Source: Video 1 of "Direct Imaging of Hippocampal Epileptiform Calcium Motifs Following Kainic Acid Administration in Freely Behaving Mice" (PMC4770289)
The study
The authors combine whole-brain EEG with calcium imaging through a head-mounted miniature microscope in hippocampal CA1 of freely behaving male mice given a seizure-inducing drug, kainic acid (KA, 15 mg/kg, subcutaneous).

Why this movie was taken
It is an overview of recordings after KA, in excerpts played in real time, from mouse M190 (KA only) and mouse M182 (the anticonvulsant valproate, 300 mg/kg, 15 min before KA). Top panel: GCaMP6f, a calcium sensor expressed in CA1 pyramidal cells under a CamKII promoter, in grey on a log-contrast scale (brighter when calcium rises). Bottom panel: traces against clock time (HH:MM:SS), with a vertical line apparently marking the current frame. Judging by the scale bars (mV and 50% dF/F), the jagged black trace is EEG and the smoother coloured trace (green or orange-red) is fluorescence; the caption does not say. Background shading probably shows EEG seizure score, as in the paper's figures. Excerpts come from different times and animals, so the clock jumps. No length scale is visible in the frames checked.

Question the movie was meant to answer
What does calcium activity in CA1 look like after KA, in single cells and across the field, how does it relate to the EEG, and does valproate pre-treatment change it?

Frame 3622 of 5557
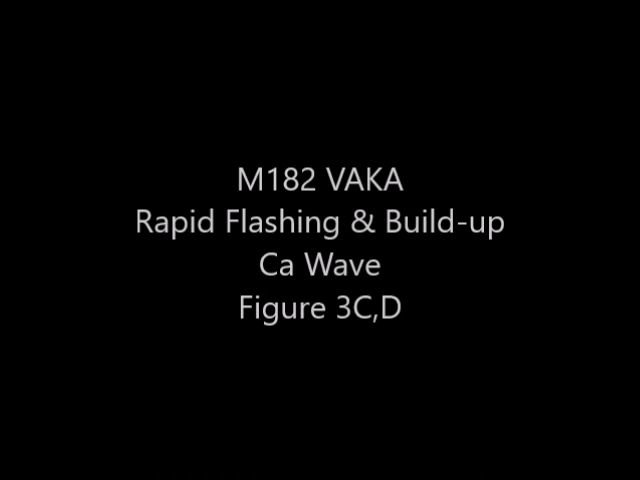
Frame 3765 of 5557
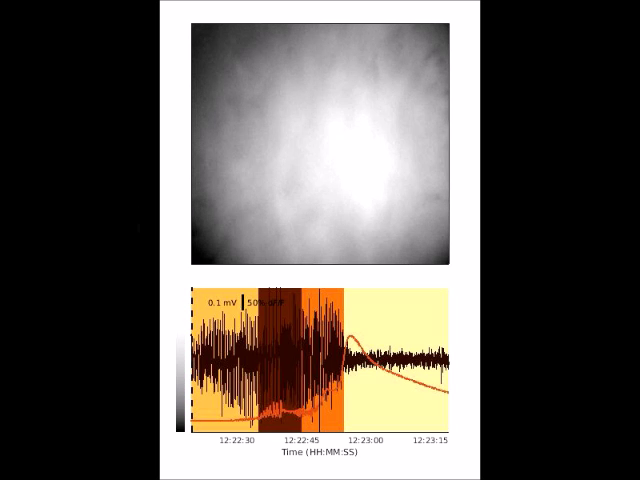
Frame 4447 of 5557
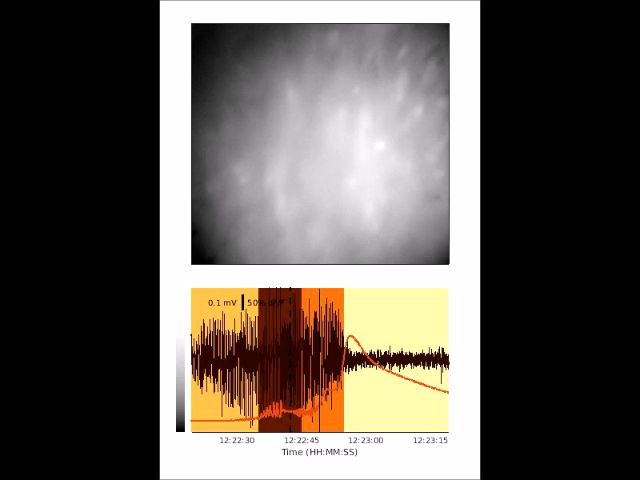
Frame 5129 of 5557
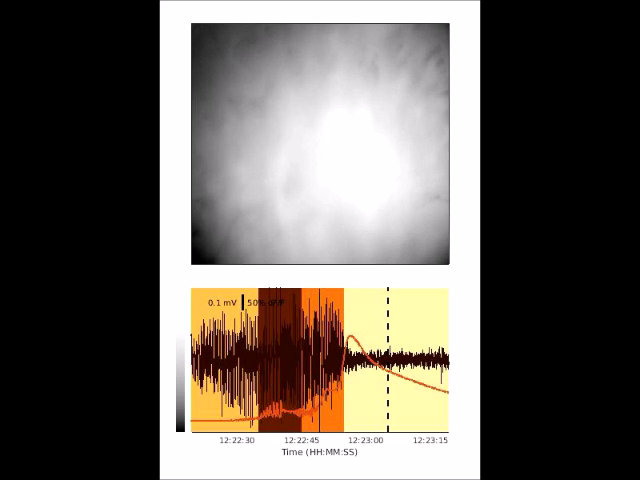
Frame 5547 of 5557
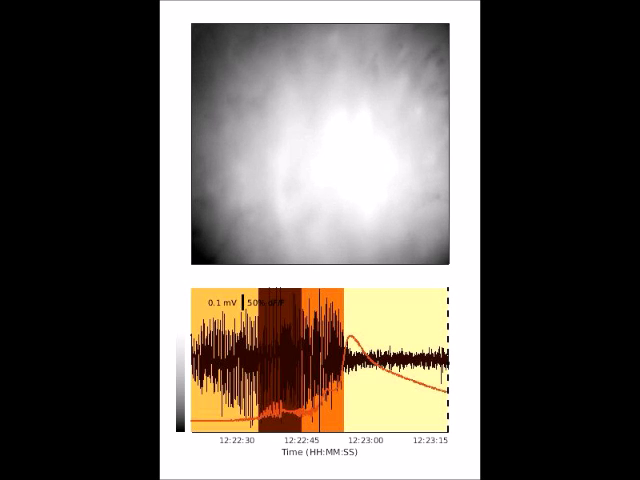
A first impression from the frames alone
A similar front crosses CA1 despite valproate pre-treatment, and large EEG spikes collapse in mid-crossing. Frame 4777 shows a new bright region at the margin, and by frame 4931 the core is broadly loaded. The notes time the crossing at about 2.5 s, with a peak near 260%. Two mice therefore share the late travelling front, but EEG stops at the end of the crossing in M190 and part-way through it in M182. The front may silence circuits beyond the field at different times depending on where it started; this is inference.

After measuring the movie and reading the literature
Seizure calcium wave persists despite valproate; EEG timing varies
In one valproate-treated mouse a bright calcium wave sweeps across the hippocampus as the large EEG spikes fade, but of four waves plotted for that animal one starts after the EEG has quietened and one peaks before it does, so the wave's arrival does not by itself set when the EEG stops.

The test the interpretation needs - entry-to-collapse interval against front direction and speed over many seizures - cannot be run: this movie holds two fronts, one per mouse, and the paper has no other movie. What can be tested goes mostly against it.

The front itself is real. In valproate-treated M182 it enters CA1 at the top near frame 4781, moves down and fills the field by about frame 4861, taking about 2.0 s and peaking near 260%. Its order in space exceeds shuffled, quiet, decay and flashing controls on two measures. M190 shows one too, taking about 5.0 s in another direction and at roughly half the speed. In 1 of 2 events (M182) the last large EEG column comes with about 59% of the field passed; in the other (M190), at about 98%. But the M182 EEG fall is graded and starts near front entry, and the lead is about two sampled frames, so 'collapse in mid-crossing' is only partly confirmed.

That the front silences circuits beyond the field is not supported. In Figure 4A, 2 of 4 M182 waves fall close to the EEG drop, one begins about 15 s after the burst has subsided, and one peaks about 0.7 min before it ends (read by eye, and the third may carry movement artefact). The isolated-flashing excerpt ends with low EEG and no wave, as does the bout near 35 min; this is the first reader's refutation criterion. On the other side, in 4 of 5 timed events EEG is low once the wave has peaked, so a contribution to seizure ending is not excluded.

I first saw an earlier M182 front crossing from left to right under continuing spikes. A second measure did not separate it from flashing, so it remains a possibility only.

The best account is a seizure-associated wave, probably spreading depolarization, loosely timed to a seizure recorded from remote electrodes. Depolarization and cause are inferred. Kainate-evoked CA1 spreading depolarization during or after bursts is known (PMC8044138), as are similar photometry waves (PMC6418290) and hippocampal postictal depression with or without such waves (PMC13607438). The source reports the wave under valproate, says it had no consistent EEG phenotype, and plots this event in Figure 4D. What is left as new is one number, the crossing stage when large spikes end.

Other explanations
1) The front silences circuits beyond the field, with delay set by where it started (first reader), ~10%. The test it needs - front entry to EEG collapse against direction and speed over many seizures, with wide-field or bilateral imaging - cannot be run here (2 imaged fronts). For: in 2 of 2 excerpts large spikes end within about 1 s of the front leaving, and the M182 fall begins near front entry. Against: waves 2 and 3 of the same mouse lie on opposite sides of the EEG drop by tens of seconds, and bouts stop without a wave. SD that does end seizures (PMC8044138) is not excluded.
2) The mid-crossing versus end-of-crossing contrast is sampling of one small field, ~85%, compatible with the best explanation: a ~0.6-0.8 s lead, 0.33 s frames, graded EEG fall, n = 1 per mouse.
3) Display or splice artefact, <5%: rescaling is real, but front position is monotonic and the cursor is linear.
4) Electrographic ictal wavefront rather than SD, ~15%. For: high speed in M182. Against: smooth spike-free rise and long decay.

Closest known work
Nearest: PMC4770289 (source, opened) reports the wave under valproate and plots this event with its EEG; left as new is only the number for how far the front had gone when large spikes ended.
PMC8044138 (opened, passages): systemic kainate, 7 of 7 mice had a CA1 SD during or shortly after a seizure burst, with suppression afterwards; 'shortly after' is attributed to an origin farther from the electrode. Differs: electrode, no calcium imaging, no valproate, higher dose, light anaesthesia.
PMC6418290 (opened, in part): photometry after 15 mg/kg KA; CSD-like waves at or after seizure end in ~50% of seizures. Differs: no spatial front.
PMC13607438 (opened, passages): PTZ rats; hippocampal SD mostly after seizure end, and postictal depression there with or without SD. Differs: electrophysiology only.
PMC10809036 (opened, passages): cortical terminal spreading waves with EEG and propagation vectors. Differs: cortex, PTZ.
PMC9087744 (opened, passages): CA1 seizure travelling waves with electrode arrays; a different phenomenon. One search on valproate and SD returned no match for this timing.

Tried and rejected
Front as rescaling or flashing: rejected for the two late fronts by shuffles, control windows and a second position measure. An earlier M182 front: not established, because the second measure did not separate it from flashing. Sharp EEG collapse in M182: rejected, the fall is graded. Shading edge as collapse time: rejected, 10-s bins. Darkening ahead of the front as suppression: rejected, display rescaling. The Fig 2 '20 um' bar: not used, as it seems inconsistent with 1 cm/min (inference). Automatic coloured-trace reading failed in M182 during the seizure; that part was read by eye from a check. A quiet-window fit crashed in a check and was redone in a check.

